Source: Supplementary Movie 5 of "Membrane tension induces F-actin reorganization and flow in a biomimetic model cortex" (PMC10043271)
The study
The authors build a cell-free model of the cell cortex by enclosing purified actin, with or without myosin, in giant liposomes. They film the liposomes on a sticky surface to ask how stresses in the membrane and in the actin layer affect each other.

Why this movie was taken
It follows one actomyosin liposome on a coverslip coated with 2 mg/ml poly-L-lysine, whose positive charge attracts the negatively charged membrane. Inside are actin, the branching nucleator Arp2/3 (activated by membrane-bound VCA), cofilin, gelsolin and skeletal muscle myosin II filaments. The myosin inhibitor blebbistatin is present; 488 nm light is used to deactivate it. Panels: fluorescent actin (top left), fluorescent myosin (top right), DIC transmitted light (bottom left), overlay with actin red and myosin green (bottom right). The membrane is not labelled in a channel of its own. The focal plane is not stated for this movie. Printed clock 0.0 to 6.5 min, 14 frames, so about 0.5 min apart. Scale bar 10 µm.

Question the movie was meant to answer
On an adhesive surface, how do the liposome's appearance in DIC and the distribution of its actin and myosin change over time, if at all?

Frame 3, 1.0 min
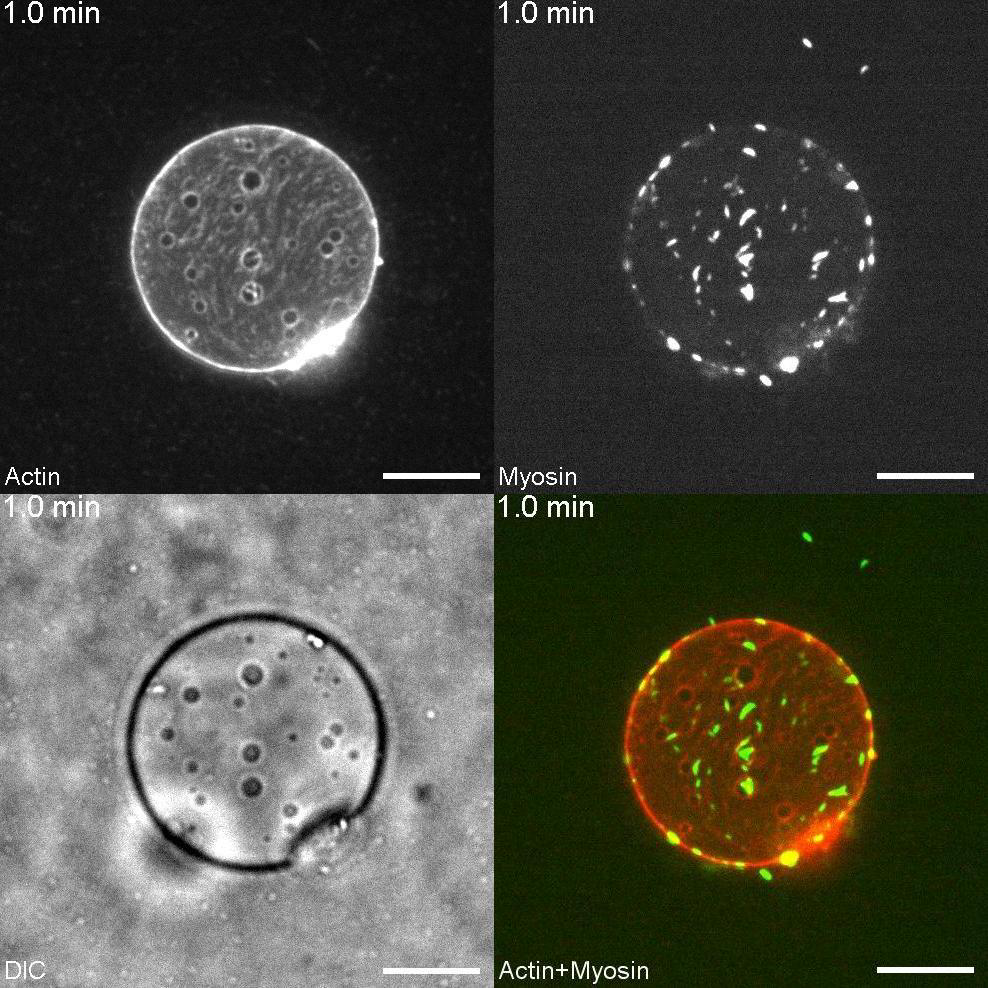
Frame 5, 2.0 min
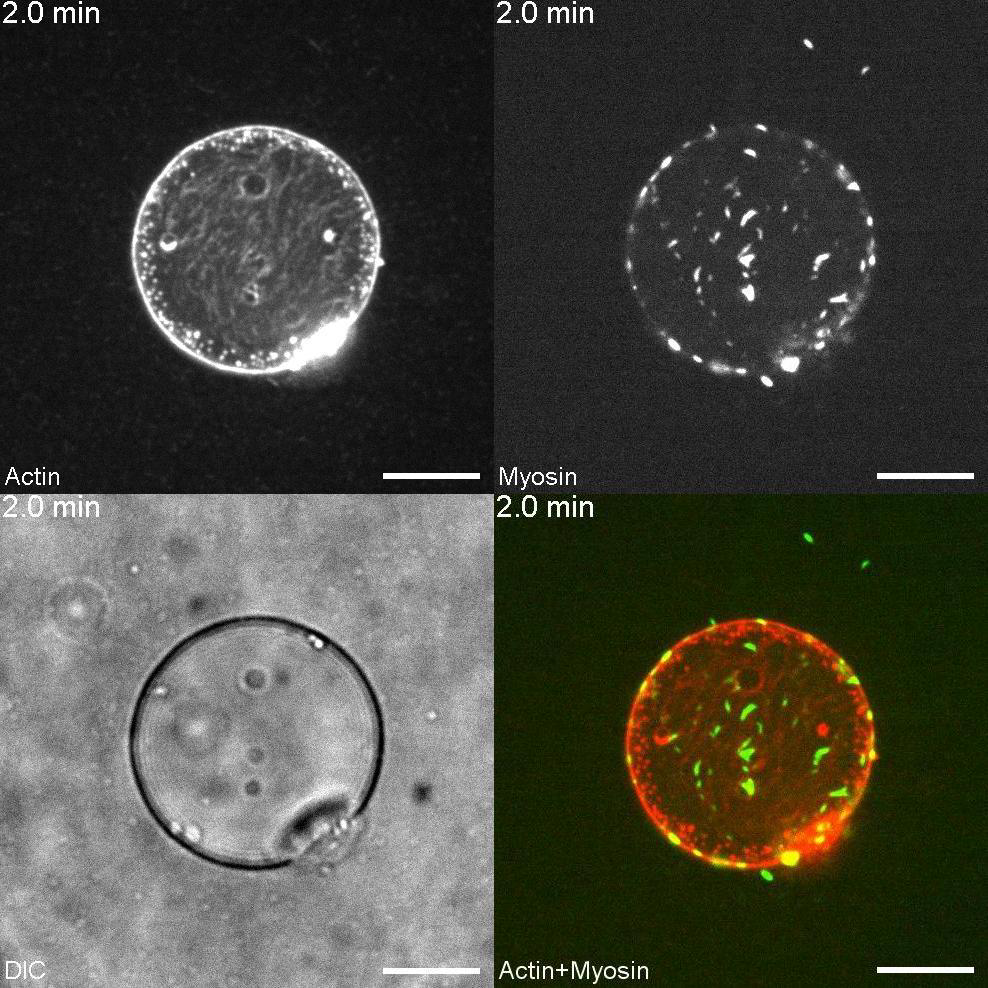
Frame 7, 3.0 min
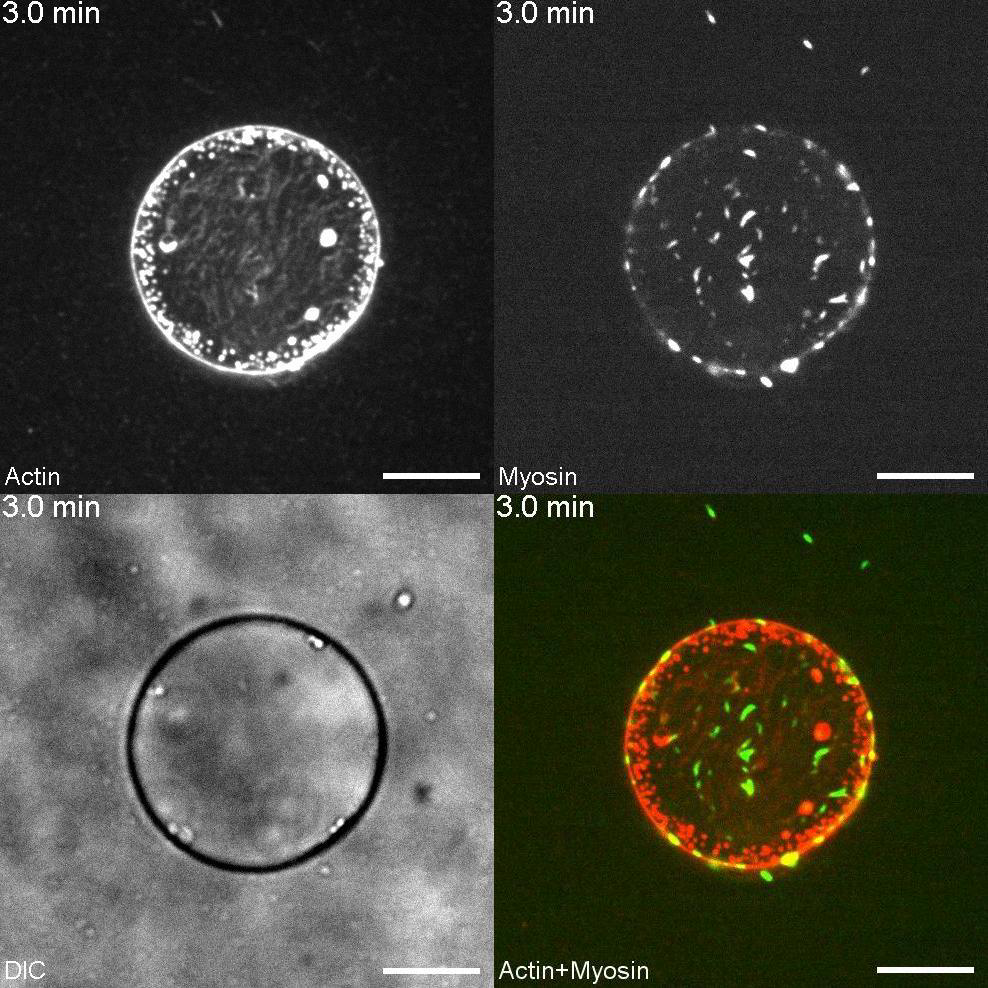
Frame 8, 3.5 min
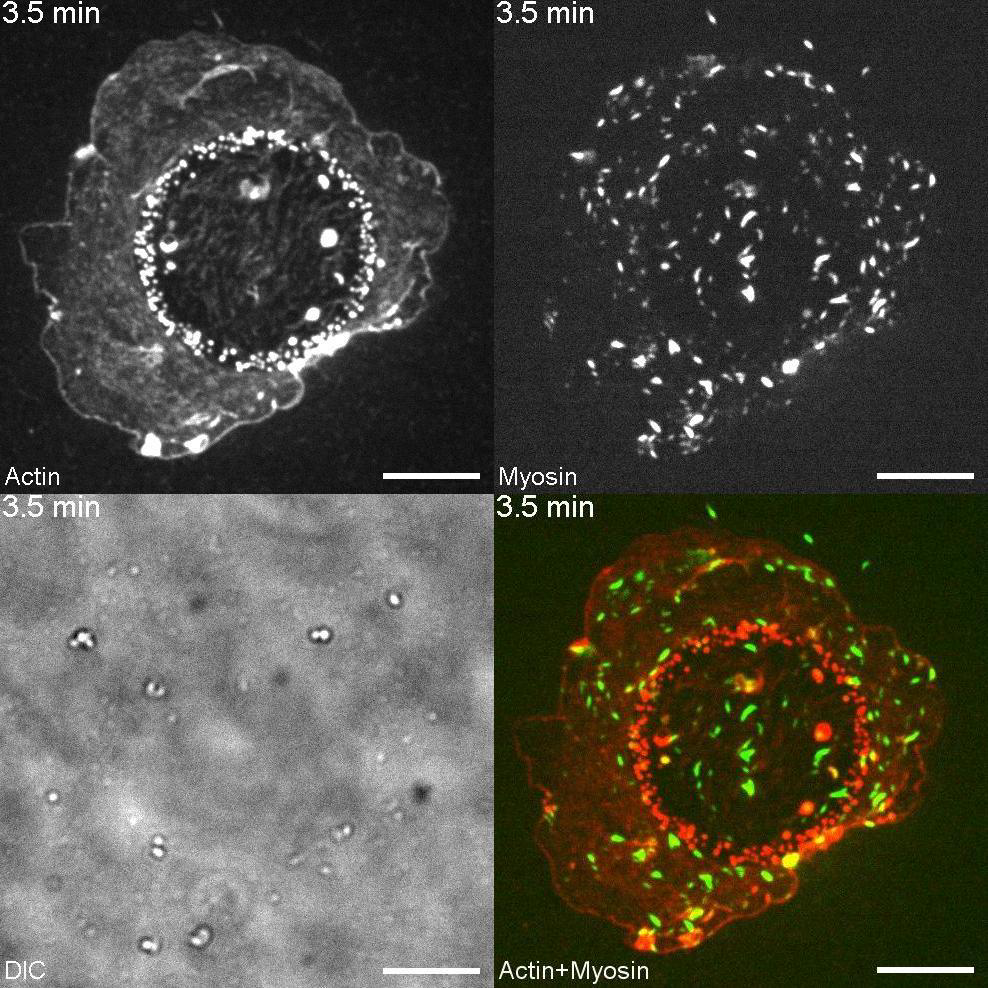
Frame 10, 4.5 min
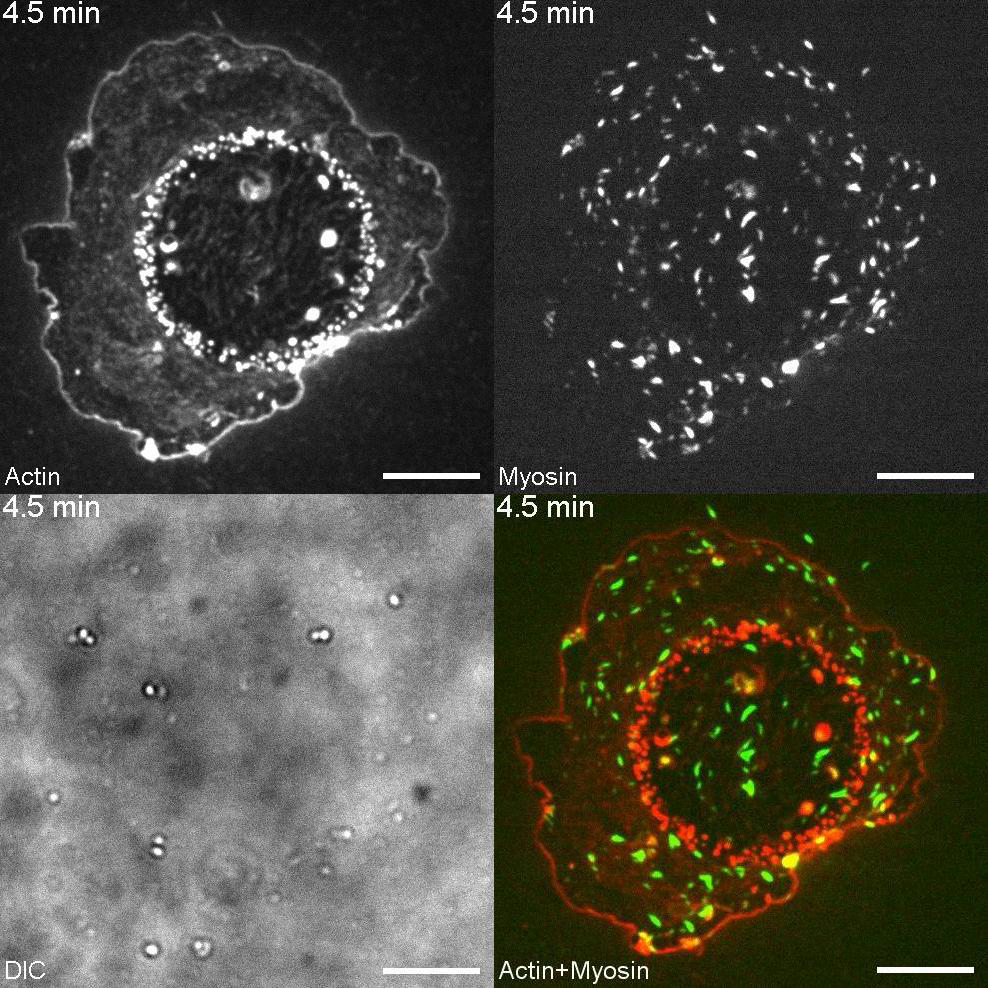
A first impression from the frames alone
The adhered liposome ruptures in one step and lays its cortex open as a lobed sheet around an unmoved contact. Seen: at 3.0 min the dark DIC edge is intact. At 3.5 min it is gone, and a thin actin sheet with scattered myosin clusters surrounds the old contact. The actin-covered area is about 2.5 times the former disc. Puncta and myosin inside the contact keep their places, and no slow inward myosin flow precedes the event. Inference: membrane tension from adhesion opened an irreversible pore. The cortex did not hold the membrane closed and did not retract afterwards. A myosin contribution shorter than 0.5 min, or a static local stress, remains possible.

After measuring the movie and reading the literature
Sticky liposome bursts, spreading its cortex outward
Between two frames 30 seconds apart, a surface-stuck artificial cell bursts and an actin sheet carrying myosin appears around its almost unmoved footprint, an event that the source paper's own figures already show for this same liposome.

What cannot be tested comes first. This movie has one liposome, frames 30 s apart, no membrane dye and no view of the dome. It shows that a rupture happened, not why.

The observation is real. Between 3.0 and 3.5 min the bright-field rim vanishes and a lobed actin sheet with scattered myosin surrounds the footprint. The actin panel changes by 25.8 grey levels at that step and by at most 10.0 at the 12 others. Covered area becomes 2.63 times the contact disc, then 2.81; a looser mask gives 2.2. Myosin spots rise from 94 to 234, as expected if the dome came down into focus. Core myosin moved a median 0.04 µm, without inward drift beforehand. The same kind of tracking does detect outward flow in Movie 8 as its pore opens, so the null result carries some weight, at the contact plane only. The footprint is not wholly unchanged: its actin signal falls by a third, an actin ring brightens, and rim myosin shifts slightly outward.

The likeliest cause is adhesion tension opening an irreversible pore, after which the dome and its cortex fall outward and stick. Myosin is not required for rupture in general, since bare Movie 1 and actin-only Movie 7 also burst, although on a denser coating. A brief myosin trigger or light damage in this liposome remains possible. The paper's dose series shows no significant effect of coating on rupture fraction, which does not help the simple adhesion account.

The form of the event is variable. Of three filmed actomyosin ruptures on this coating, two (this one and Movie 6) put actin outside the footprint, and only this one leaves a broad, lasting sheet; in Movie 6 the actin gathers into a band near its outer border. Movie 8 opens a pore inside the footprint. Movie 9 loses contrast without a sheet.

The paper already shows this. Figs 3a and 4a display this same liposome at 3.5 min, labelled as the rupture phase, and Supp. Fig. 7 shows the Movie 6 liposome and five others after rupture. The text gives tension reaching lysis as the cause, and reports that myosin speeds pore opening. Plain vesicles are known to burst into heart-shaped or round patches (PMC9097520). What is left is small: the sheet's area, the still contact, and an outward fall that the paper's retracting-pore account, as far as I read it, does not describe.

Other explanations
(1) Myosin triggers or is needed for this rupture: about 12%. For: blebbistatin is light-inactivated; Supp. Fig. 10 shows myosin motion rising when the membrane becomes permeable before rupture. Against: no inward drift at the contact in frames 6-7, with the tracker able to see flow in Movie 8; rupture without myosin in 2 of 2 such movies, at another coating dose. Dome and sub-30-s action unseen. My own tracker found only a weak rise of myosin motion in Movie 9 (medians 0.03-0.07 before and 0.04-0.12 µm after), so it is not sensitive to weak activation. (2) Light damage as main cause: about 7%. No unilluminated control, so untested. (3) Focus jump, splice or display change: under 1%. Spots in the contact and debris outside keep place and sharpness, clock continuous. (4) Sugar equilibration only: excluded, as a sheet appears; Movie 9 loses contrast without one. (5) Outward actin growth: unlikely, since nearly full size appears in one frame carrying discrete myosin spots; not formally excluded.

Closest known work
Nearest: PMC10043271 (source, opened): same liposome, event and proposed cause. Left over: sheet area (2.63-2.81x), stillness of the contact, and the outward rather than inward-pore geometry, as unreported measurements on one liposome. PMC9097520 (opened, passages): giant lipid and polymer vesicles rupture on glass or PDMS into heart-shaped or circular patches once adhesion raises tension past a critical value, polymer vesicles often in a single burst; same kind of rupture, no cortex. PMC11236970 (abstract only, not opened): branched cortex resists myosin-driven shape change in unruptured liposomes. PMC1861791 (Hamai 2007) was requested but is not in the open collection, so it is not used as evidence.

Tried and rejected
First sheet-width measure was contaminated by detached bright pixels, replaced by a connected mask. Automatic circle fit in Movie 6 failed (68% inliers, neighbouring aggregate), so its area ratios are not used. Idea that Movie 6's actin retracts inward after rupture: rejected, its bright band sits 1-2 then 2-3 µm outside the contact (hand-set circle, clean sector). Idea that the pore starts at a defect: not repeated in Movie 6. Wide-gate tracking of Movie 5 has high chance matching (about 80%), so the tighter-gate core result is used. Searches (6 searches) found no paper on outward cortex spreading other than the source; this is a limited search of titles and abstracts.

